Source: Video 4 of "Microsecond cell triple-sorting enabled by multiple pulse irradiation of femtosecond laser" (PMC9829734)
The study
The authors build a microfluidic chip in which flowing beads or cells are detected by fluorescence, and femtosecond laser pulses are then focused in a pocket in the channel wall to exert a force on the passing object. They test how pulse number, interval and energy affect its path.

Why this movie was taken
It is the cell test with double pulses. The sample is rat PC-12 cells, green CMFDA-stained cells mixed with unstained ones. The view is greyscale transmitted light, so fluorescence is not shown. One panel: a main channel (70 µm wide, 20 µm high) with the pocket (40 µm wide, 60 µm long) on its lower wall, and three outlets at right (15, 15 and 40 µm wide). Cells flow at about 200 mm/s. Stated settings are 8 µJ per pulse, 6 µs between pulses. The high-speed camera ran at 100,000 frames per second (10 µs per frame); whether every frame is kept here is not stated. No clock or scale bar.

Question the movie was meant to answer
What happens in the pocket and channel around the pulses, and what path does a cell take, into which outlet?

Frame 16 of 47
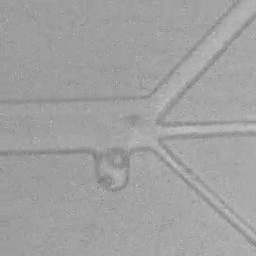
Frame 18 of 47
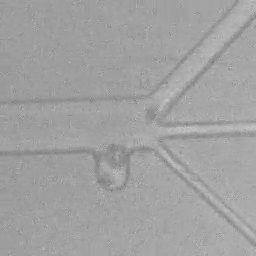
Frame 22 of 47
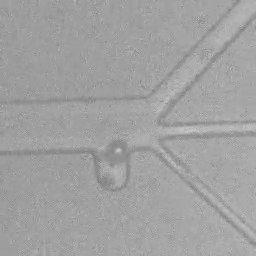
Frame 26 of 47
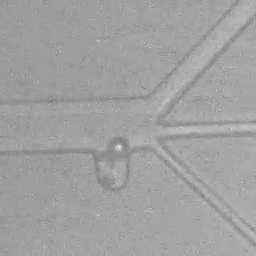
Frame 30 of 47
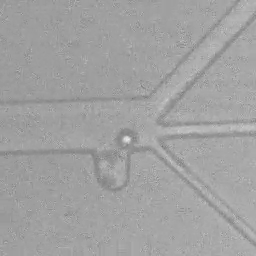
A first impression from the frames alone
The residual bubble holds about ten times more gas than the pocket's dissolved air could supply. Frames: a strongly refracting body 27-30 µm wide persists from frame 16 to the end. A rounded pancake of that width in a 20 µm high channel is roughly 8,000-10,000 µm³. The pocket (40 x 60 x 20 µm) holds at most 48,000 µm³ of liquid. Established knowledge: air-saturated water holds only about 2% of its volume as gas, so the whole pocket could release about 1,000 µm³. This weakens my earlier statement that the bubble is mostly dissolved air. Inference: the gas may instead come from water split by the plasma (under 1% of 16 µJ would be enough energy), from breakdown or outgassing of the chip wall, or from gas trapped beforehand. If it is plasma chemistry, hydrogen, oxygen and reactive oxygen species would form beside the cells being sorted, a possible injury route separate from the mechanical push.

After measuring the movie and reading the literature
Leftover laser bubble outgrows the pocket's dissolved air
In the one cell movie with two laser pulses, a leftover bubble holds roughly 4 to 13 times the air dissolved in the pocket's water, but the movie cannot show whether the extra gas was made by the laser or was air gathered from elsewhere.

The tests that would decide the cause (degassed medium, another chip material, a gas or peroxide assay) cannot be run on a movie. What can be checked is size, in one cell event.

After the double pulse a gas-like body is left behind. Nothing is there before frame 15; in frame 16 the new dark area in the pocket jumps from 6 to 540 pixels. The body becomes a lens with a dark ring 21 µm across and an outer edge of 31 µm. It is then squeezed into the pocket-side outlet as a plug 71 µm long, stable over the last four frames; earlier it read up to 84 µm while entering.

The disc gives 4,700-11,700 µm³. The plug gives 3,300 µm³ as a thin thread and 11,700 µm³ as a round 15 µm cylinder. The pocket's water holds 850-910 µm³ of dissolved gas. The excess is 4 to 13 times in this one event. In the double-pulse bead movie it is 1.9 to 7.5 times. "About ten" is within range but too exact.

Does this mean plasma chemistry? Not shown. Vapour alone would vanish in about a microsecond, so the gas is probably non-condensable. Energy is no obstacle: about 0.5% of 16 µJ would do. But the comparison assumes a sealed pocket, and scaling from published work gives a free cavity of about 210 µm at 8 µJ, so air could come from channel liquid or PDMS. Diffusion seems too slow, although that ignores jetting and mixing.

Several results go against breakdown gas. The sheath is deionized water, and in distilled water degassing abolished such bubbles in the nearest published work. The bead movie also makes a bubble. The yield per microjoule is below the published one. S3 leaves nothing above about 5 µm, though its pulse is not visible. Free bubbles follow 2 of 2 double-pulse and 0 of 2 single-pulse movies, too few to tie to pulse number.

The source paper labels the gas bubbles and attributes them to dissolved air, without a volume budget in the parts read. The nearest paper, PMC9643501, already names both dissolved air and photochemical decomposition, reports bubble contact as not critical for viability, and leaves reactive oxygen species open. What remains new is the volume argument in a confined sorter. I judge this a new case of a known kind, of modest interest. The injury route has no evidence here, since bubble and cell leave by different outlets.

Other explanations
1. Air only, from a larger liquid volume, gas-rich PDMS or supersaturated liquid (about 35% as the main source). For: PDMS chip; deionized sheath; degassing result in distilled water; cavity probably larger than the pocket. Against: simple diffusion is too slow, but that ignores jetting, mixing and rebounds; the PBS bubble survived degassing.
2. Gas from PDMS or glass breakdown (about 15% as the main source, counted within breakdown gas). For: at 8 µJ in a 20 µm channel the plasma may reach a wall (inference); static discs in S1, S2 and S4. Against: no measurement separates wall from liquid.
3. Gas trapped beforehand (about 5%). For: a dark mark at the pocket mouth before the pulse. Against: it remains after (correlation 0.89, means 154 and 152).
4. Vapour only (about 2%). Against: stable plug far from the focus.
5. Overestimated size removes the excess (about 5% in S4, about 15% in S2). The thinnest S4 estimate is 3.8 times the inventory; the smallest in S2 is 1.9 times.
6. Cell clump or debris (about 2%). Against: appears within one frame, lens-like core, smooth elongation.

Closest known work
PMC9643501 (opened), nearest. Same: residual gas bubbles after fs breakdown in culture medium; contents named as dissolved air and photochemical decompositions; contact not critical for viability; reactive oxygen species named as an open question. Differs: 0.3 µJ, open medium, bubbles of 1-10 µm, no gas budget. Left as new: only the volume budget in a confined sorter at 8 µJ per pulse, n = 1 cell movie plus 1 bead movie.
PMC9492780 (opened): persisting microbubbles of 10-40 µm after fs filaments; plasma dissociation mentioned; no gas budget in passages read.
PMC4263672 (opened): persistent gas bubbles between fs pulses; no composition in passages read.
PMC9701683 (abstract only): cavitation beside PDMS with trapped air. PMC9117265 (abstract only): spark-cavitation sorter.

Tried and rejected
Thin-bubble escape: narrowest S4 thread still 3.8 times the pocket's air. Pre-trapped gas at the mouth mark: unchanged. Video noise: control 0-28 px. Counting the static pocket disc as gas: dropped, since the ring fit finds no bubble-like ring. Plug in S2 as a second gauge: the exit body reaches about 37 µm while still entering at the last frame, so no clean volume. Plug threshold: about 7 µm spread in frames 44-46, unstable in frames 40, 41 and 43 at the strictest threshold. Automatic cell tracking failed in a check and was redone in a check. Search for fs-laser hydrogen yields: no usable open measurement.

